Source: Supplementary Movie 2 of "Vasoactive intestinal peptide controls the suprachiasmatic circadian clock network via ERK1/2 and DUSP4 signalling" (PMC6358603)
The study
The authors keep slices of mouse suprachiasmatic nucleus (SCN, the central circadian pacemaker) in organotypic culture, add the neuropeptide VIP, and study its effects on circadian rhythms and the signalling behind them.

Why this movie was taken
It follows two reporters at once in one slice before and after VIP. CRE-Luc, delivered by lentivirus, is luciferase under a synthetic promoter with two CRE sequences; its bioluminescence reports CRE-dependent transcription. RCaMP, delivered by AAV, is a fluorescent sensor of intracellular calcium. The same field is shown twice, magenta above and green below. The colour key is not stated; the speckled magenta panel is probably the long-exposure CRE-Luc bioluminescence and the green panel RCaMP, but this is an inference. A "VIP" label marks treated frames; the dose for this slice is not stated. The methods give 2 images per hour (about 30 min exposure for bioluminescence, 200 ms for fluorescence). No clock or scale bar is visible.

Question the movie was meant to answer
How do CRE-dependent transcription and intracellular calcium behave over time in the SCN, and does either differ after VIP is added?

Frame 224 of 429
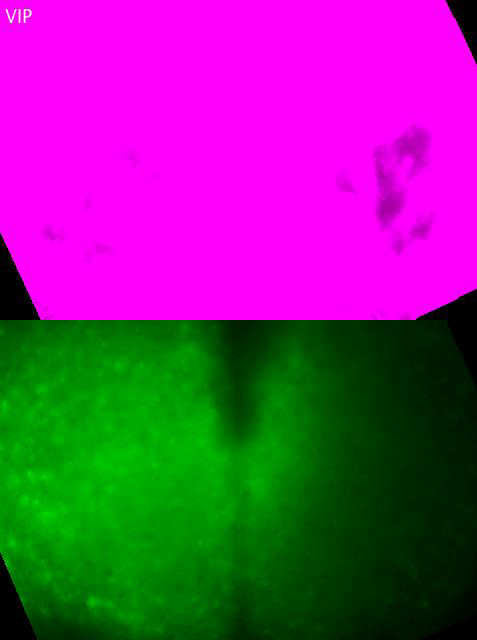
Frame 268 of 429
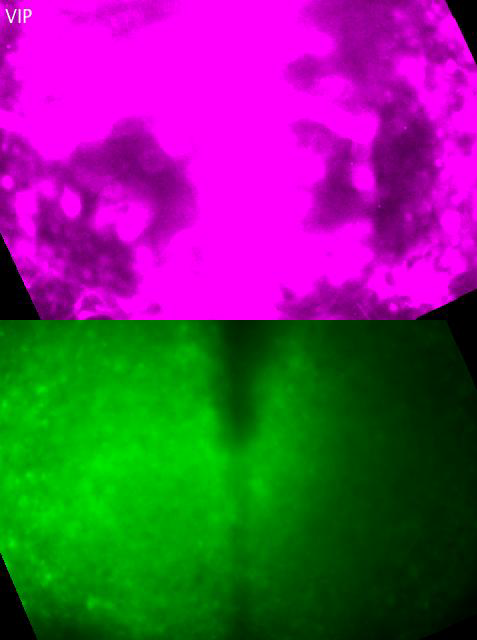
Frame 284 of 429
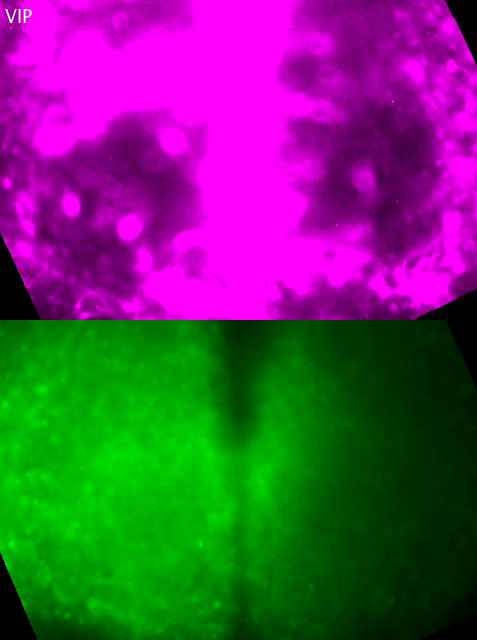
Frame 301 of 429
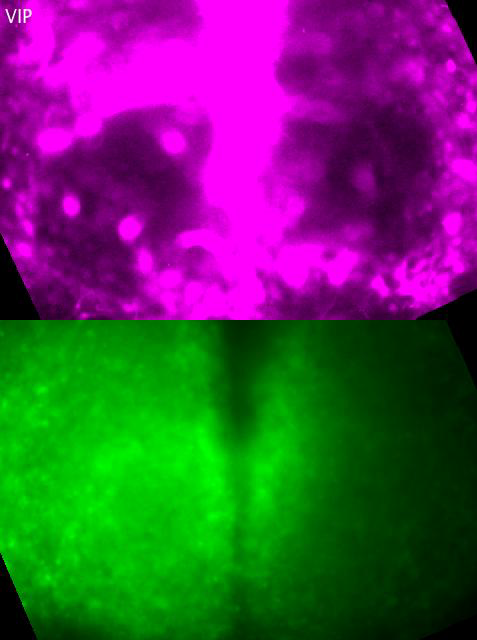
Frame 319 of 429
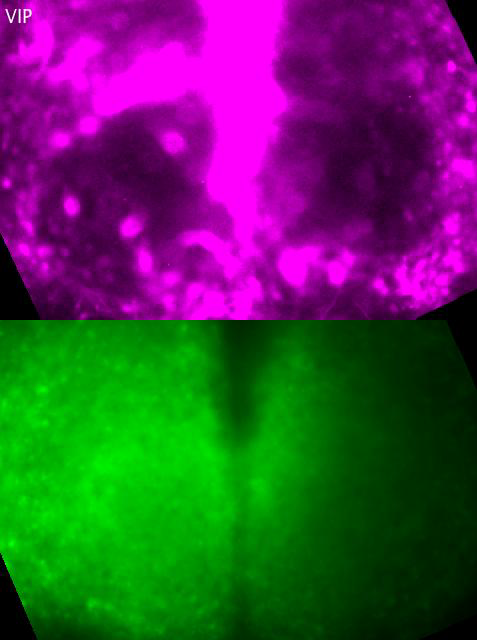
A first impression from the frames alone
After VIP, medial and lateral calcium rhythms drift apart steadily, as if running at two periods. In the notes, medial highs fall near frames 200, 249, 296, 347 and 394 (mean interval about 24.3 h), and lateral highs near 206, 257, 309, 360 or later, and 412 (about 25.8 h). The gap grows from about 3 h to about 9 h, although the regions peaked within 1 h of each other before VIP. The drift is gradual over successive cycles, which suggests a lasting period difference rather than a single unequal phase shift. Inference: excess VIP weakens the coupling that normally forces one period and exposes region-specific ones. If so, the regions should approach antiphase within a few more cycles.

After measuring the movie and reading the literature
After VIP, clock regions run at different speeds
In one mouse brain-clock slice, a dose of the signalling peptide VIP was followed by the calcium rhythms of different regions drifting apart by about one to two hours per cycle, with areas near the midline and lower edge running faster than areas at the sides, although all had kept the same time before.

This is one slice with no vehicle partner, and its single-cell test did not support a cell-level claim. What it does show is regional. 

The suprachiasmatic nucleus keeps one time because its cells hold each other to a common period. Calcium rhythms here obeyed that rule until VIP was added. Before VIP, regional lags were about an hour or less and flat, and blocks across the field had periods of 23.5-23.85 h. Afterwards the right medial strip ran at 24.65 h, the left lateral field at 25.80 h and the ventral edge at 24.25 h, with non-overlapping bootstrap intervals. A period above 25.2 h was found in 21 of 27 lateral blocks, 1 of 20 medial and 1 of 22 ventral ones. The right-medial to left-lateral lag rose from 3.1 to 8.3 h, almost linearly. The first reader's numbers are right. The two abrupt intensity steps precede the fitted window, and saturation and movement are negligible.

Two corrections apply. The period forms a graded map, fast at the ventral edge and midline and slow laterally and dorsally, not two compartments. Whether the ventral edge lies wholly inside the nucleus is unknown. VIP was also followed by an initial offset of about 2-3 h, before the drift.

The cause is inferred. Weakened coupling could expose pre-existing regional speeds: places that led slightly before VIP ran faster afterwards (rho 0.85 over 84 blocks). Much of this is shared position; 0.45 remains when position is removed, and blocks are not independent. The main rival, stronger direct lengthening by VIP in lateral tissue, is credible because the paper finds lengthening under TTX. Ageing or handling cannot be excluded. Two fixed-phase components can also imitate the drift, but need a fine balance everywhere.

Scale matters. Unfiltered spots follow the map (26 of 41 lateral, 2 of 32 medial above 25.2 h), but once diffuse light is filtered out only 7 of 24 lateral and 4 of 26 medial spots do (also). The slow lateral signal is largely diffuse. The PER2::LUC movie has a similar spatial order but does not confirm the periods.

The paper reports dispersed PER2::LUC periods, lost coherence and a reoriented wave, and plots calcium only as whole-slice data; no supplementary legend covers this experiment. Forskolin causes the same kind of drift in rat SCN, and Gq activation disperses calcium periods in mouse. What remains new is the regional calcium map after VIP: a new case of known behaviour, to be decided by vehicle-matched slices with resolved cells.

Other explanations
1. VIP itself lengthens period more in lateral tissue (uneven response), without unmasking: about 25%. For: TTX-resistant lengthening in the paper. Against: does not by itself predict the pre-VIP phase correlation, though that is partly shared position. Still needs coupling too weak to hold regions together.
2. Culture ageing, medium or handling rather than VIP: about 15%. Against: four cycles without drift, then change at VIP. Not testable without vehicle.
3. Same period everywhere with two fixed-phase components damping differently: about 5%. Fits equally well (about 3% unexplained), but needs near-antiphase components of similar size and nearly equal decay in all six regions.
4. One unequal phase shift only: under 5%. An initial offset exists but the lag keeps growing.
5. Baseline rise or detrending: about 4%. It does displace turning points (the left medial-to-left lateral trough gap stays at 5-6 frames for four cycles while the peak gap grows from 7 to 15), but fits with trend degrees 2-4 agree.
6. Out-of-focus light: can blur the map and leaves open which cells produce it; it cannot by itself create separating periods.

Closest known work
Nearest opened: PMC9578605, rat SCN horizontal slices, Per2::dLuc. Forskolin makes regional phase differences grow daily, short periods caudal-medial, long rostral-lateral; vehicle stays fixed. Same: common period when coupled, progressive drift, medial short and lateral long. Differs: rat, clock-gene reporter, forskolin, horizontal plane. It cites Koinuma 2013 (not opened) for a dorsomedial short-period region; here the fastest zone is ventral.
PMC3666084 (passages opened): mouse SCN; Gq-DREADD activation desynchronises GCaMP3 calcium rhythms and irreversibly lengthens and disperses cell periods. No growing regional drift in the passages read.
PMC6358603 (source): period dispersal and altered wave axis after VIP in PER2::LUC.
PMC8081951 (review, passages opened): cites An 2013 (not opened) that excess VIP reduces SCN synchrony.
PMC12915189 (passages opened): VIP pulses in slices; no regional drift in those passages.
Left as new: the regional period map in calcium, in mouse, after VIP. PMC5562299 and PMC7341843 were seen only as search results.

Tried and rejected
Filtered spots as a single-cell test: did not support the regional difference (138 of 280 spots usable; a check: 7 of 24 lateral and 4 of 26 medial above 25.2 h). Multi-scale filtering: the leading lateral component rises from about 24.9 h at fine scale to 25.5 h at coarse scale, so the slow lateral rhythm is mostly diffuse. Coherence of unfiltered lateral spots fell from 0.98 to 0.36 as amplitude fell, so noise contributes. Within row bands, distance from midline predicts period (rho 0.50-0.84) except the lowest left band (-0.08). Windowed phases with cubic trend and the pre-VIP window 112-157 are unstable. Mirror symmetry (rho 0.84) is inflated by the shared ventral gradient. Regional CRE-Luc after VIP: saturated until frames 265-418, then noisy. Movie 1 dorsal tip: weakly rhythmic and short-period fits after VIP. Fields outside the nucleus give unstable periods across trend degrees.

